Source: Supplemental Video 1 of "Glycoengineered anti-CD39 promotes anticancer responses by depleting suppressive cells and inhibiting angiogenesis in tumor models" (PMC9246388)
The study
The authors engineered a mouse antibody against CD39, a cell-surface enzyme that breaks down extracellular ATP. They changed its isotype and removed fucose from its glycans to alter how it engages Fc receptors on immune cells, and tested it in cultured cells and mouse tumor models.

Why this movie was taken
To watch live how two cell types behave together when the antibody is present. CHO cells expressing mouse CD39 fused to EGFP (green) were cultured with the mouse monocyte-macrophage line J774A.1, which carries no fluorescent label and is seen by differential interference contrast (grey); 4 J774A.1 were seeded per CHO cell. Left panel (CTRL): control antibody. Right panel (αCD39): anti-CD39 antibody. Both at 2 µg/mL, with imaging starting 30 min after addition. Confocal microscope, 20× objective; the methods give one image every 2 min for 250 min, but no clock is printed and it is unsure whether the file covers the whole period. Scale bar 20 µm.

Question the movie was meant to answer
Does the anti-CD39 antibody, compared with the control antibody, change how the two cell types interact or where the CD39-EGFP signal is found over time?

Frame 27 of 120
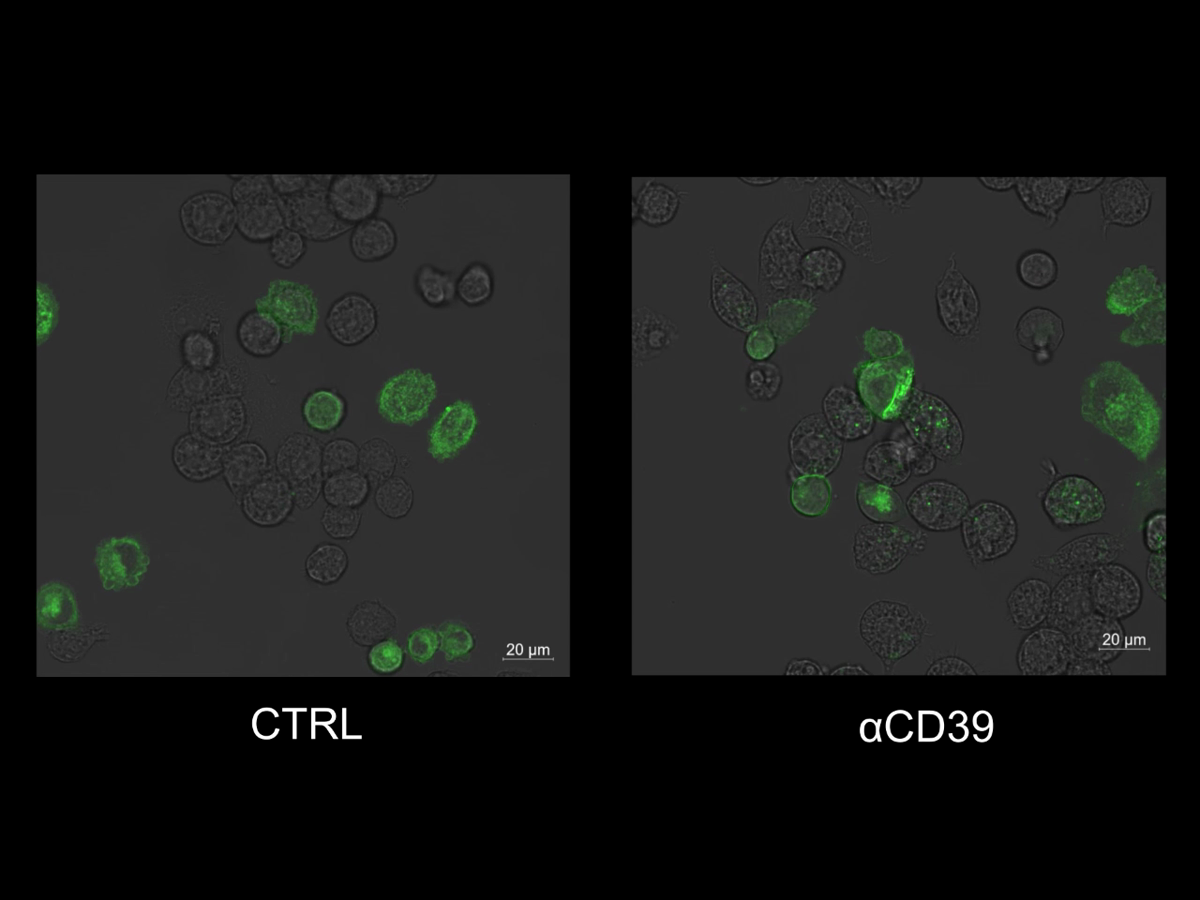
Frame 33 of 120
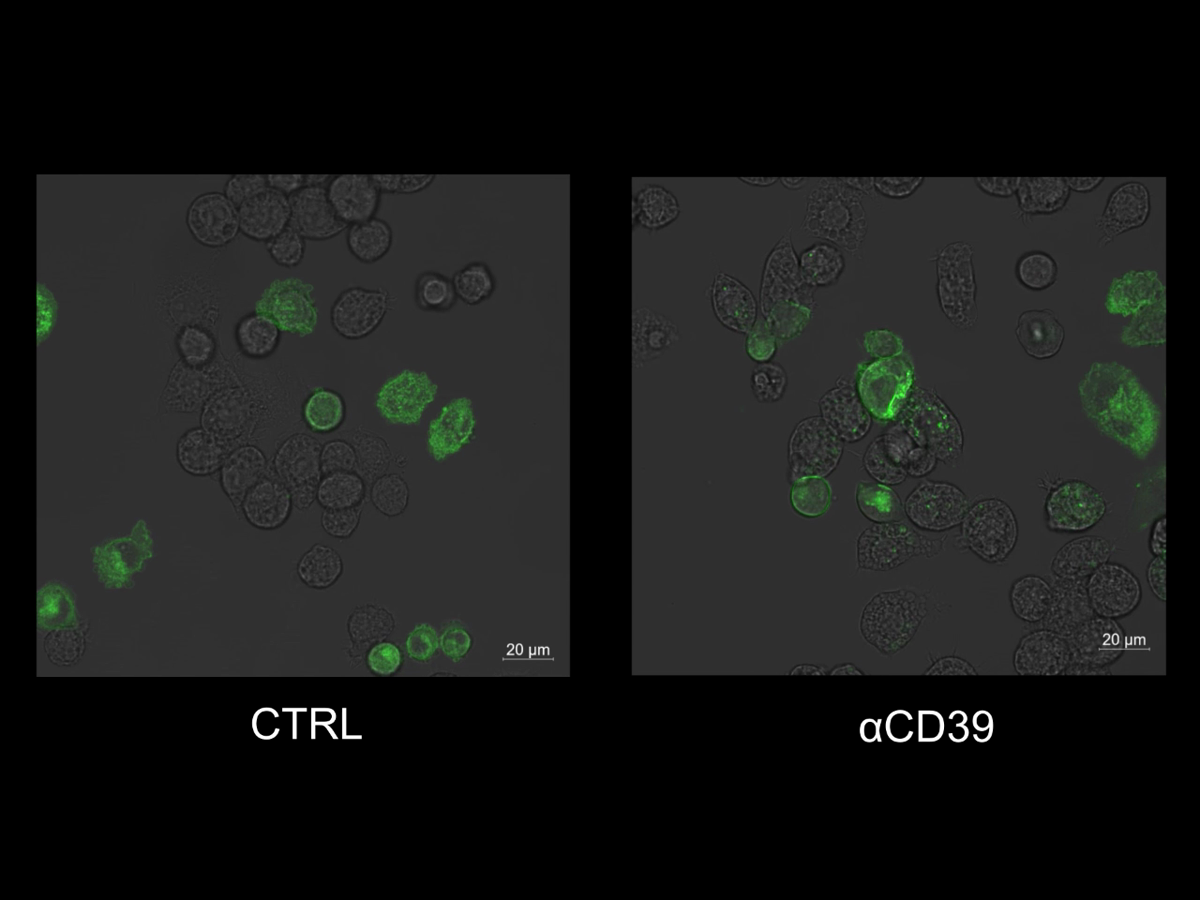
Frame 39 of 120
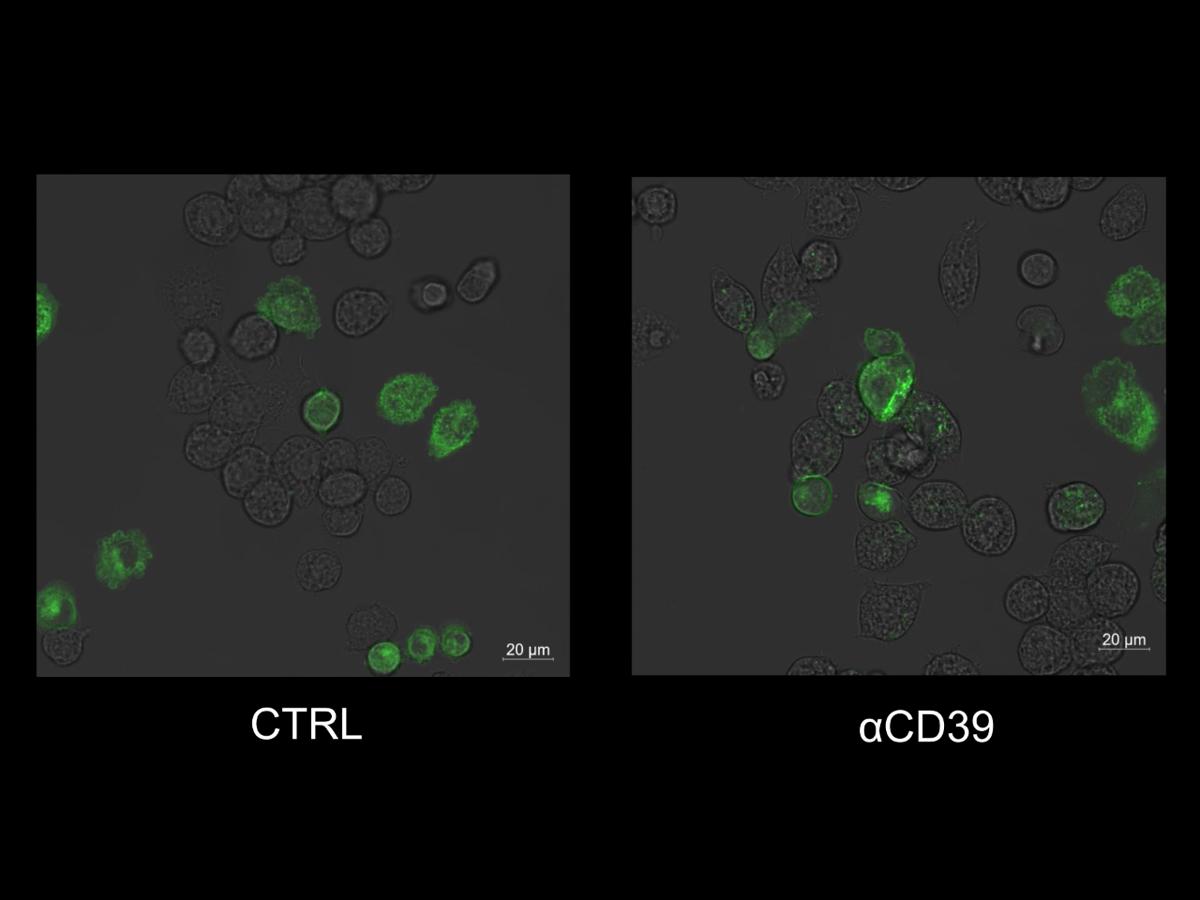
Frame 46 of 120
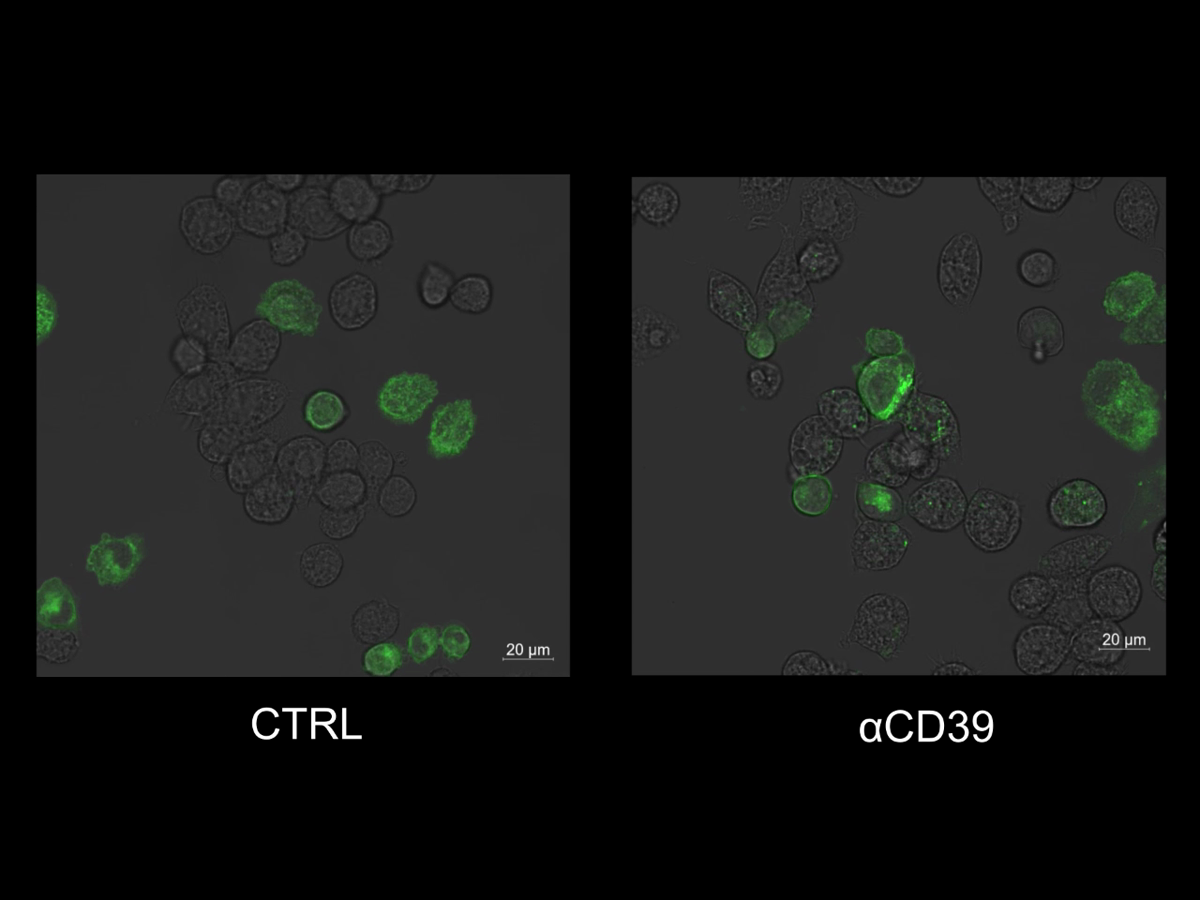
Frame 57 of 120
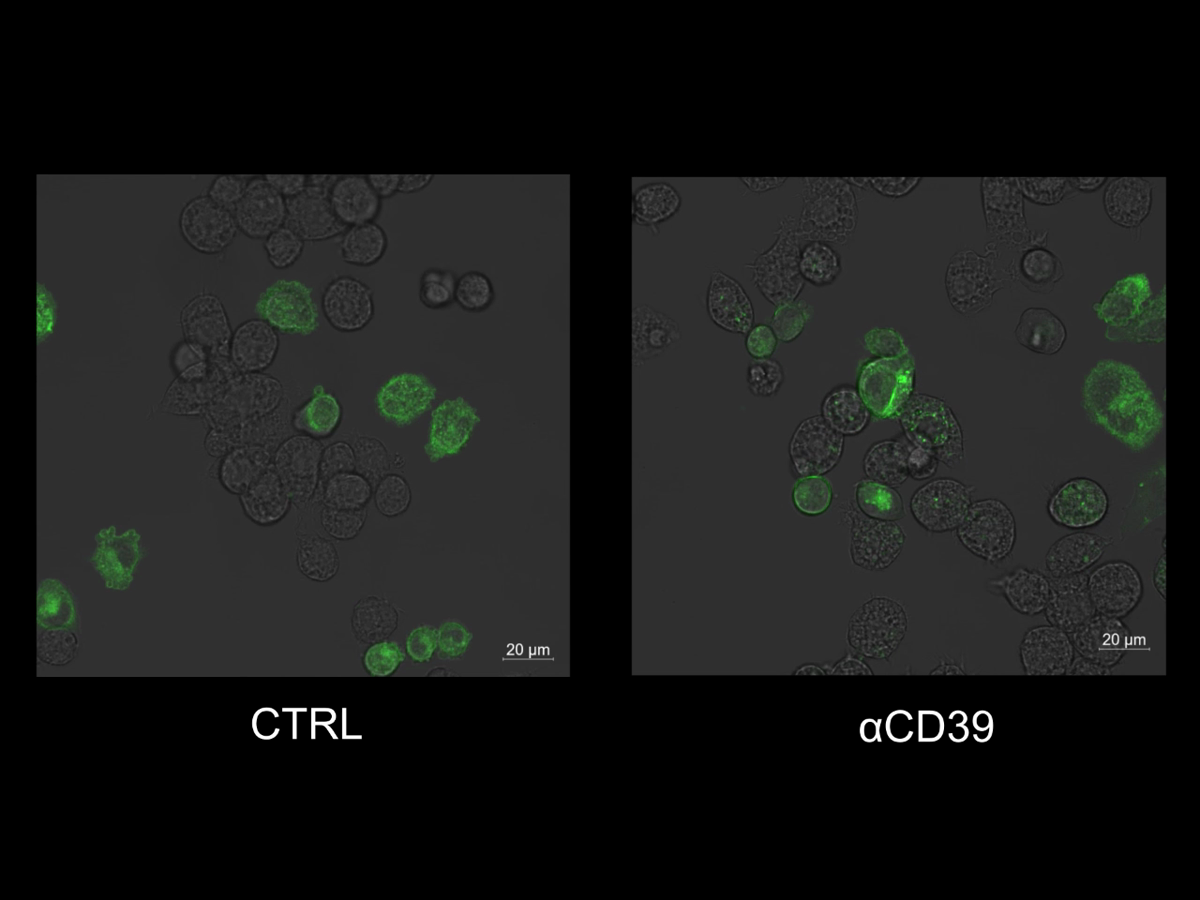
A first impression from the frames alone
Visible CD39 uptake coincides with the macrophage pulling away, not with its long spread contact. Seen: the macrophage arrives without dots and lies along a bright CD39-EGFP line for several images while staying empty. As it retreats, the CHO edge rises into a labelled peak (frame 63), and a few dots then appear behind its tip (frames 69-77). Known: Fcγ receptor-driven trogocytosis needs actin-generated force. Inference: gathering of CD39 and removal of membrane may be separate steps, with traction during separation limiting removal. This is one event with few dots, in a single plane.

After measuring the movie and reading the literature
Macrophage shows stolen CD39 dots while withdrawing
In one of the two arrivals of an immune cell on a green-tagged target cell that could be followed, the first faint green dots showed as it drew back; in the other, dots increased while the cells stayed attached, and dots half as bright would have been missed.

Against the claim first. Of two macrophages that could be followed arriving on a CD39-EGFP CHO cell, one gained dots without leaving. It spread onto a round CHO cell at frame 8 and its green, measured in outlines redrawn for each image, went from 463 and 258 (frames 2, 8) to 1465, 1835 and 1820 (14, 20, 26) while attached; in the half away from its loaded neighbour it went from 0 to 1411 before falling to 315-448. It had dots at the start and touches a loaded macrophage, so this is a strong but not perfect counterexample. The tests that would show cause (fast 3D imaging, force, myosin or actin inhibition, Fc-silent antibody) cannot be run on this file.

The described sequence itself is real, in one pair. The file holds 21 distinct αCD39 images, about 12 min apart if they span the stated 250 min (inference). The macrophage has zero measured green in all six contact images (32-62), then 49, 467 and 386 at 68, 74 and 80; empty field stays at zero. A continuous bright line marks the CHO edge at 32-38 but dims by 50. The edge is a labelled peak at 68-74 and flat at 80, when thin strands join the cells. The control panel has almost no detached dots.

That the cell was truly empty is untested. Its measured green returns to zero at 86-92 after dots were seen, and its shape changes from flat to sharply bounded as dots appear. Dots from frame 74, placed in spread-contact images and recompressed, survive moderate compression but at half brightness nearly vanish. The CHO cell loses about a third of its in-plane green before any dot, but its area shrinks equally.

The paper reports engulfment and its contact and Fc dependence, without timing uptake against withdrawal in what I read. The nearest paper I opened, PMC13253326, shows a target protrusion stretched into a macrophage and a vesicle splitting off within 8-30 s; PMC3022012 shows puncta entering within minutes of capture. What remains new is one coincidence with withdrawal.

I judge the observation confirmed for this pair, the interpretation not supported, and the event an ordinary instance of trogocytosis. Traction on leaving stays possible for this contact only.

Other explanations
1. Dots were present during spreading but hidden (out of plane or below the compression floor). For: M returns to 0 at 86-92 after 386 at 80, with a faint block at 86; M changes from flat to sharply bounded between 62 and 68, just as dots appear; neighbour's green rises from about 750 to 2835 with no CHO contact visible in the plane; half-bright dots are lost. Against: 6 of 6 contact images at zero, then clear order behind the peak. About 40%; compatible with the best explanation.

2. Traction on withdrawal is the removal step in this pair. For: peak, dots, then strands. Against: n=1; no force or inhibitor; 1 of 1 other arrival gains dots while attached. About 12%.

3. Lag: internalisation takes long enough to become visible only at withdrawal. For: line at 32-38, dots from 68. Against: rituximab puncta enter within minutes of capture (PMC3022012); the other arrival shows the rise in 1-2 images. About 20%.

4. CD39 left the CHO cell during contact. Green falls 24,556 to 16,298 (frames 26 to 62) before visible dots, but area falls 1744 to 1087 px with mean unchanged (14-15), so rounding or leaving the plane fits as well. Control-panel total falls about 6% over 2-62. Cannot be decided.

5. Noise or splice. Rejected: zero background; signal in 3 successive independent images.

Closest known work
Nearest: PMC13253326 (opened at passages). A target protrusion is stretched into a macrophage and a vesicle separates within one 8-30 s frame, in under 10 min; some protrusions retract without a bite; opsonised targets also tested. Same: peak then dot. Differs: fast 3D imaging, cytosolic label, not tied to the macrophage leaving. What is left as new: only the coincidence with withdrawal, in one pair.
PMC3022012 (opened at passages): RAW264.7 on rituximab-coated B cells; antibody gathers at the interface and puncta enter within minutes, with no stated wait for withdrawal. Authors favour endocytic uptake.
PMC12716991 (opened at passages): low target tension favours small bites; force and pinching discussed; no withdrawal test in the passages read.
PMC3777198 (opened at passages): FcγR-transferred CD8 is internalised quickly by neutrophils.
PMC9326535 (opened at passages): review; nothing on withdrawal in the passages read.
PMC6128830, PMC6599028 (abstracts only): related mechanics in lymphocytes.

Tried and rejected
Noise or splice: rejected. CHO green loss as proof of earlier uptake: unusable because area shrinks in step. Fixed outline for the second macrophage: replaced by outlines redrawn per image, which keep the rise but lower or raise single values. Looking for further arrivals at the right and lower right of the αCD39 panel: no further dot-free macrophage seen arriving on a CHO cell there (sampled images, by eye). Re-compression is a stand-in: the movie's own settings are unknown and the source was already compressed. Searches turned up no paper claiming withdrawal-coupled trogocytosis; titles and abstracts only.

